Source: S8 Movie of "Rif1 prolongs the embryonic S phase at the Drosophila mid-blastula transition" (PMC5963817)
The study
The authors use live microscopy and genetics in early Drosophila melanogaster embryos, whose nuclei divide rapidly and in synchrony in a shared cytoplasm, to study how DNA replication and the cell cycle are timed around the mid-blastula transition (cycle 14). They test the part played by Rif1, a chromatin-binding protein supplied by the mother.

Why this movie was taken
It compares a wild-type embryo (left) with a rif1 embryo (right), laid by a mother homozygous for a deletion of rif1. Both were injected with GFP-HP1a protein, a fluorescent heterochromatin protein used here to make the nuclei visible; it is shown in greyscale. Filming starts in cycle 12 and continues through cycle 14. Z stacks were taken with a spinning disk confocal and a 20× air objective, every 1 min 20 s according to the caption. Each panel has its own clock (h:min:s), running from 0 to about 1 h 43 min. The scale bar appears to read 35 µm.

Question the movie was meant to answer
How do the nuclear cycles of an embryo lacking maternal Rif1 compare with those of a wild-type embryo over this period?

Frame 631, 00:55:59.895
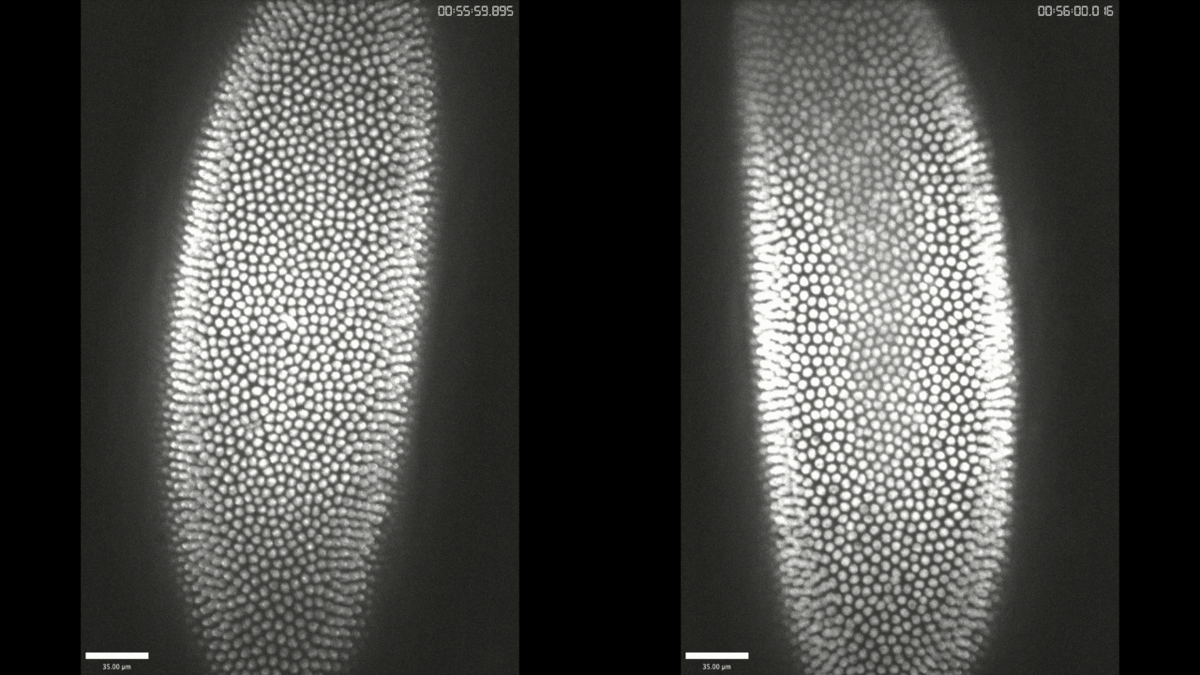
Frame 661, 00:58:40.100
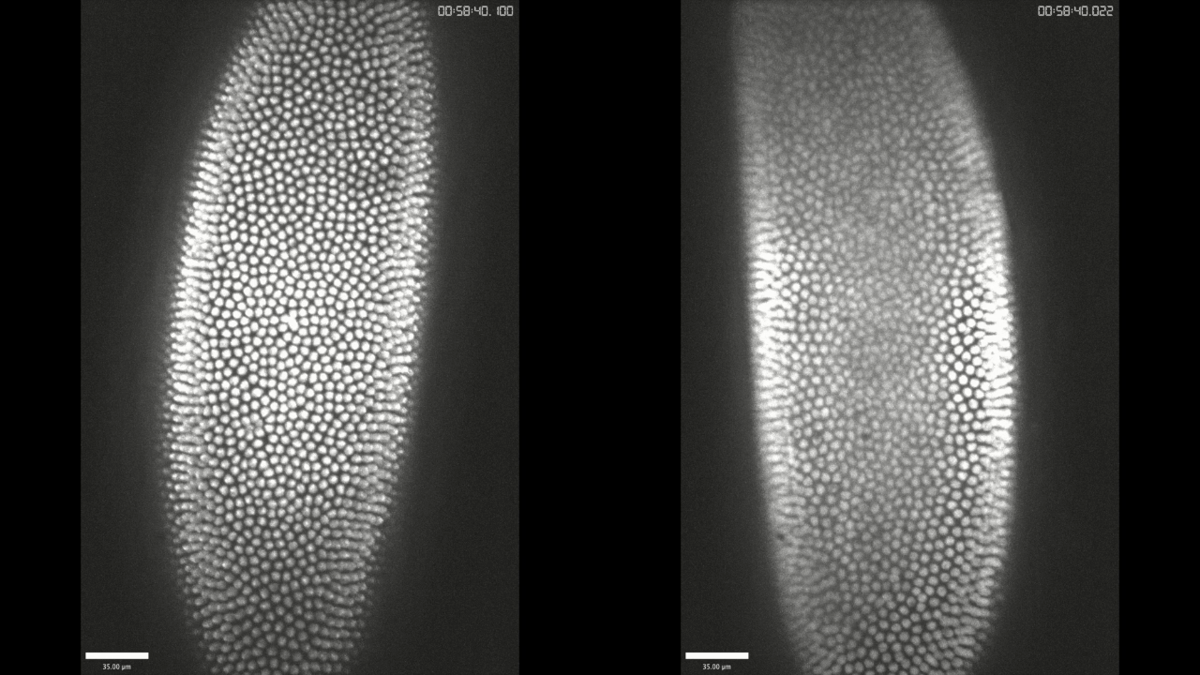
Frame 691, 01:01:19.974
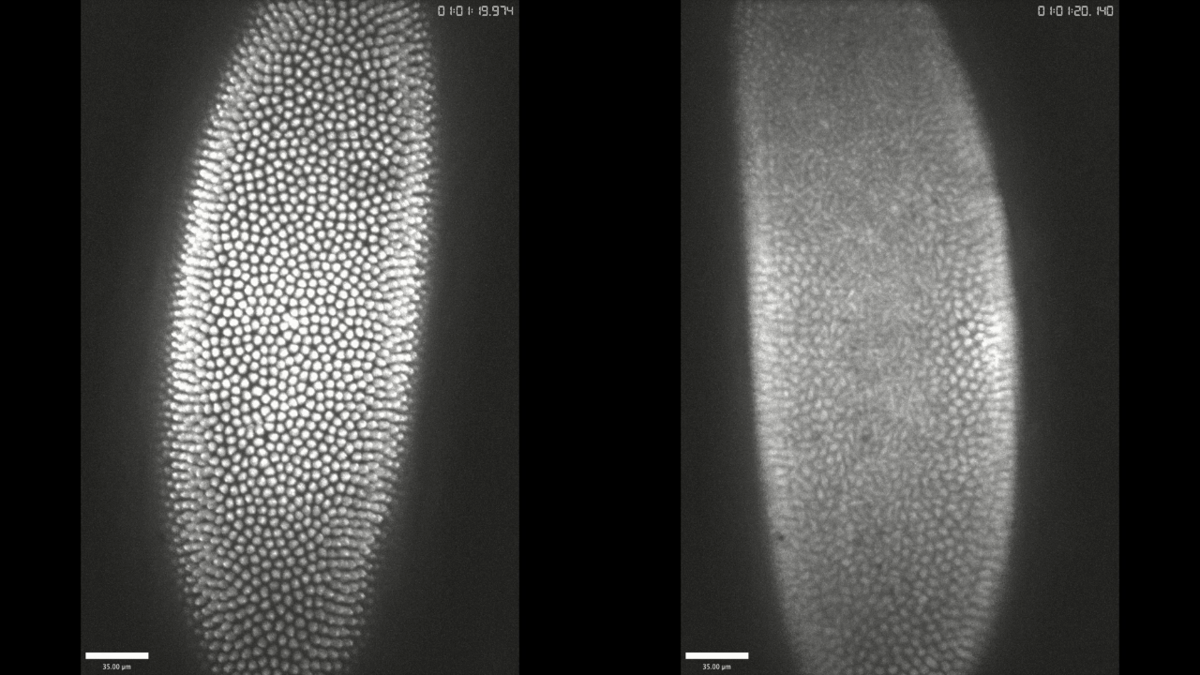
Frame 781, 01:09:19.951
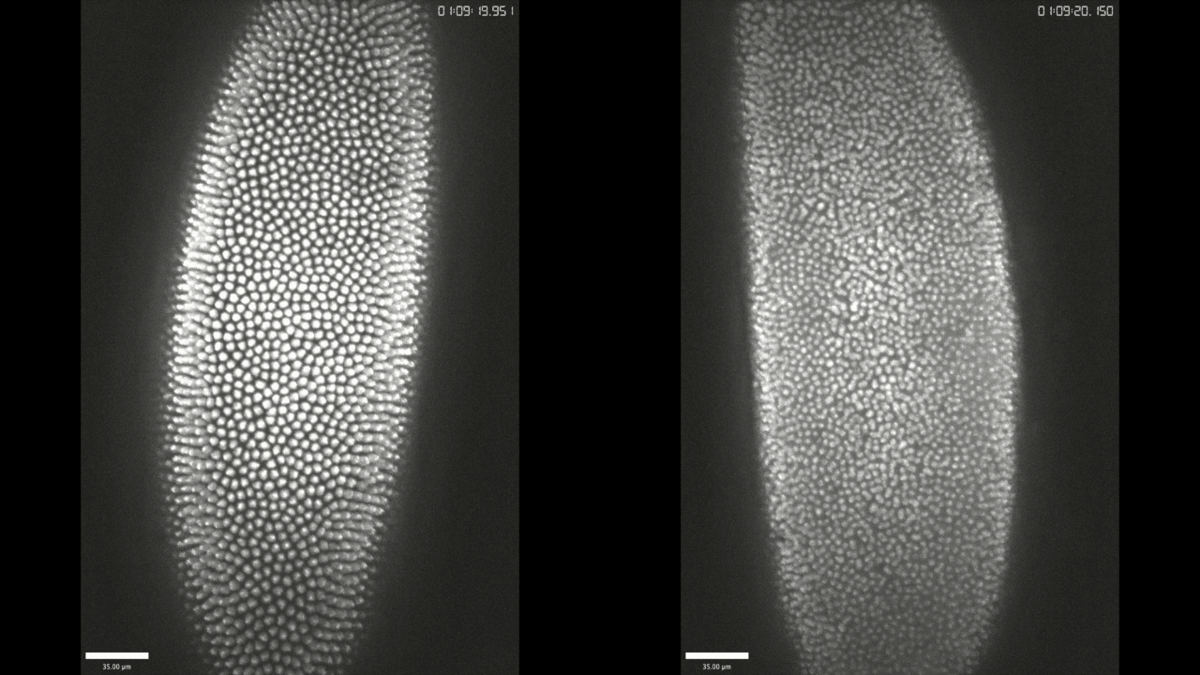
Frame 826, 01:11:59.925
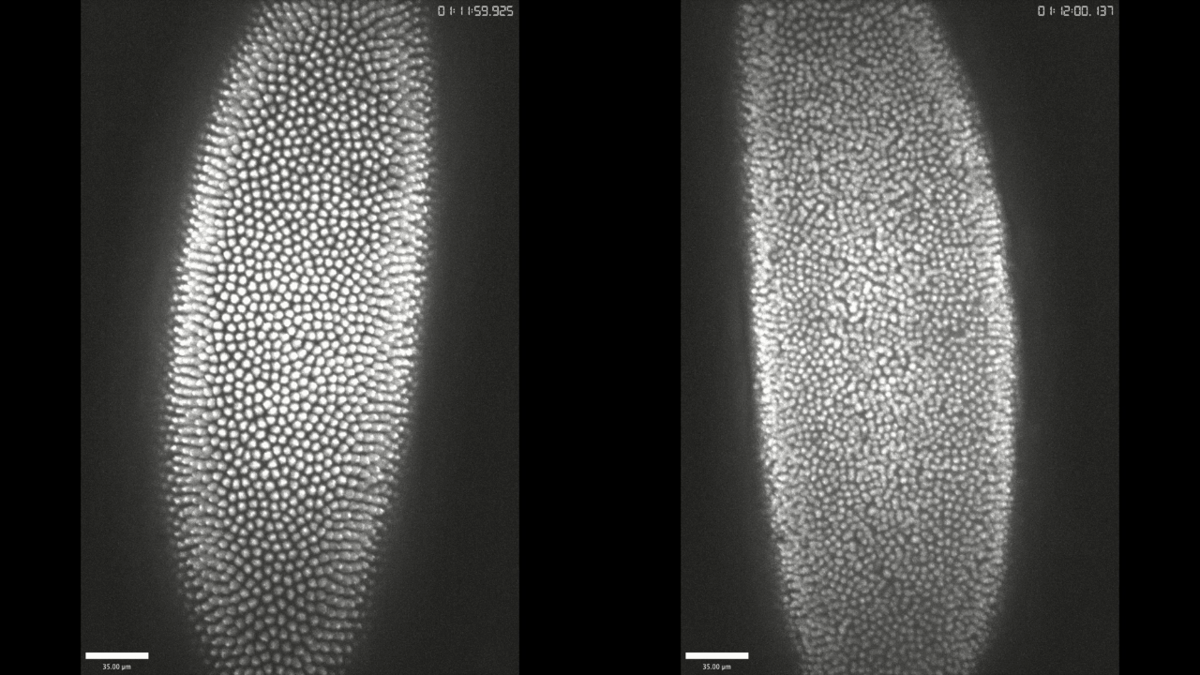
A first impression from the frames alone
Without maternal Rif1 nearly the whole visible surface runs a sweeping, syncytial-style mitosis 14 about 22-24 min into the cycle. Seen: rif1 nuclei lose GFP-HP1a from 54:40, pass through streaks and return as smaller, more numerous nuclei by 1:04:00-1:06:40. Wild-type central nuclei stay full past 67 min. Established: normal mitosis 14 is late and follows separate domains set by Cdc25 transcription. Inference: early completion of S phase releases mitosis while maternal Cdc25 remains, so the division follows a spreading wave instead of the zygotic domain map. Only one embryo per genotype is shown.

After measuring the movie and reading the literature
Some embryos lacking Rif1 divide once too often
The one fly embryo shown here that lacks the maternal protein Rif1 makes an extra division of nearly all its visible nuclei after the normal embryo has stopped dividing, but the authors already report this and saw it in only 6 of 82 such embryos.

What cannot be tested comes first. The movie shows one embryo per genotype and has no readout of S phase, Cdk1 or Cdc25, so it cannot test the cause, and no other movie of the paper shows a rif1 embryo.

The division itself is seen. In the rif1 embryo, nuclei lose GFP-HP1a from 54:40, pass through streaks and return smaller and more numerous. With a threshold that can fail, 1032 of 1052 surface positions lose over 30% of nuclear contrast between 52 and 68 min, against 0 of 959 in wild type; mitosis 13 gives 1050/1052 and 959/959 by the same test. My first version claimed all positions from a measure that could not fail; I withdraw that. The right flank, last to enter, also re-forms as small nuclei. The count rises at every filter width, but from about 270 to anywhere between 321 and 432, so I do not claim a fold-change beyond 1.2-1.6. The authors report nuclear fall-in, which would lower it. Entry begins about 24 min after mitosis 13.

The paper already reports this. The S8 caption names an extra synchronous mitosis at about 23 min; Fig 6C gives 6 of 82 rif1 embryos and 0 of 50 wild type; the text proposes shortened S phase plus residual maternal cyclin:Cdk1. The reader's title therefore reaches too far: 76 of 82 did not divide early, and stills of rif1 embryos in Figs 6A and 8B are undivided at 64 min. The reader's mechanism is partly supported: short S phase may permit the division but is not enough. S7 agrees, with shortened S phase and no mitosis in its small field. Maternal Cdc25 is inference.

What the passages read leave out is the spatial order. The extra mitosis starts at the top and along a midline strip and reaches both flanks some 3-5 min later. The 10-90% spread is 3.5-3.7 min, against about 1 min for mitoses 12 and 13, at three smoothings. 'Sweeping' is right; 'syncytial-style wave' is not established, because the order matches mitosis 13 only weakly (0.39-0.44), mitosis 12 not at all, and those two mitoses are too fast for the frame interval. Local density does not explain the order (36 blocks, rho 0.13, p 0.44), although the embryo as a whole has about 9-13% fewer cycle 14 nuclei than wild type, so a density effect between embryos stays possible; PpV mutants argue against it elsewhere.

Verdict: the observation is confirmed in 1 of 1 rif1 embryo shown, and is the paper's own reported minority phenotype. Mapping entry order in the other five dividing embryos, faster and with a known axis, would test what is left.

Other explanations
(1) Lower nuclear density after loss at mitosis 13 delays the MBT. For: rif1 cycle 14 count is about 9-13% below WT although cycle 13 matched. Against: in 36 non-overlapping blocks density does not predict entry time (rho 0.13, p 0.44), replacing the weak rho 0.26 from overlapping windows; in PpV mutants extra division did not track density. This does not test density between embryos. About 0.12. (2) Early zygotic string on the domain map. For: midline-first order not that of mitosis 12 (rho about 0), only weakly that of 13 (0.39-0.44). Against: very early and one continuous sweep. About 0.08; dorsoventral tuning of a maternal trigger stays open. (3) Focus, bleaching, sinking nuclei: against, streaks, count rise at every filter, recovery. Below 0.01. (4) Injection or GFP-HP1a effect alone: against, WT 0/50. Below 0.05.

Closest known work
Nearest: PMC5963817 (source, opened), same embryo, division, frequency and proposed mechanism; left as new, only the spatial order and spread. PMC6829155 (opened, passages): PpV mutants, complete or partial extra nuclear cycle, not correlated with density; differs in gene. PMC7162543 (opened, passages): PpV embryos and high Cdc25/Twine, extra division in 10% of trbl mutants; same low-penetrance logic, different entry point. PMC9245680 (opened, passages): Rif1 hubs; the words searched returned only normal patterned mitosis 14. PMC3616919 (abstract only): normal blastoderm divisions go in waves from the poles. PMC4999262 (Cdk1 waves) could not be opened.

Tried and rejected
Half-drop timing as proof that every position divides: circular, replaced by a fixed threshold. A single fold-increase: rejected, post-division count runs 321-432 with filter width, widest filter only 1.2 fold. Density as cause of order: no link in 36 blocks. Mitosis 12 and 13 order as a reference: weak, spread is below the 1.33 min frame interval and entry/exit orders disagree. Naming the midline dorsal or ventral: not decidable. Comparing brightness between embryos: injected dye, uneven.

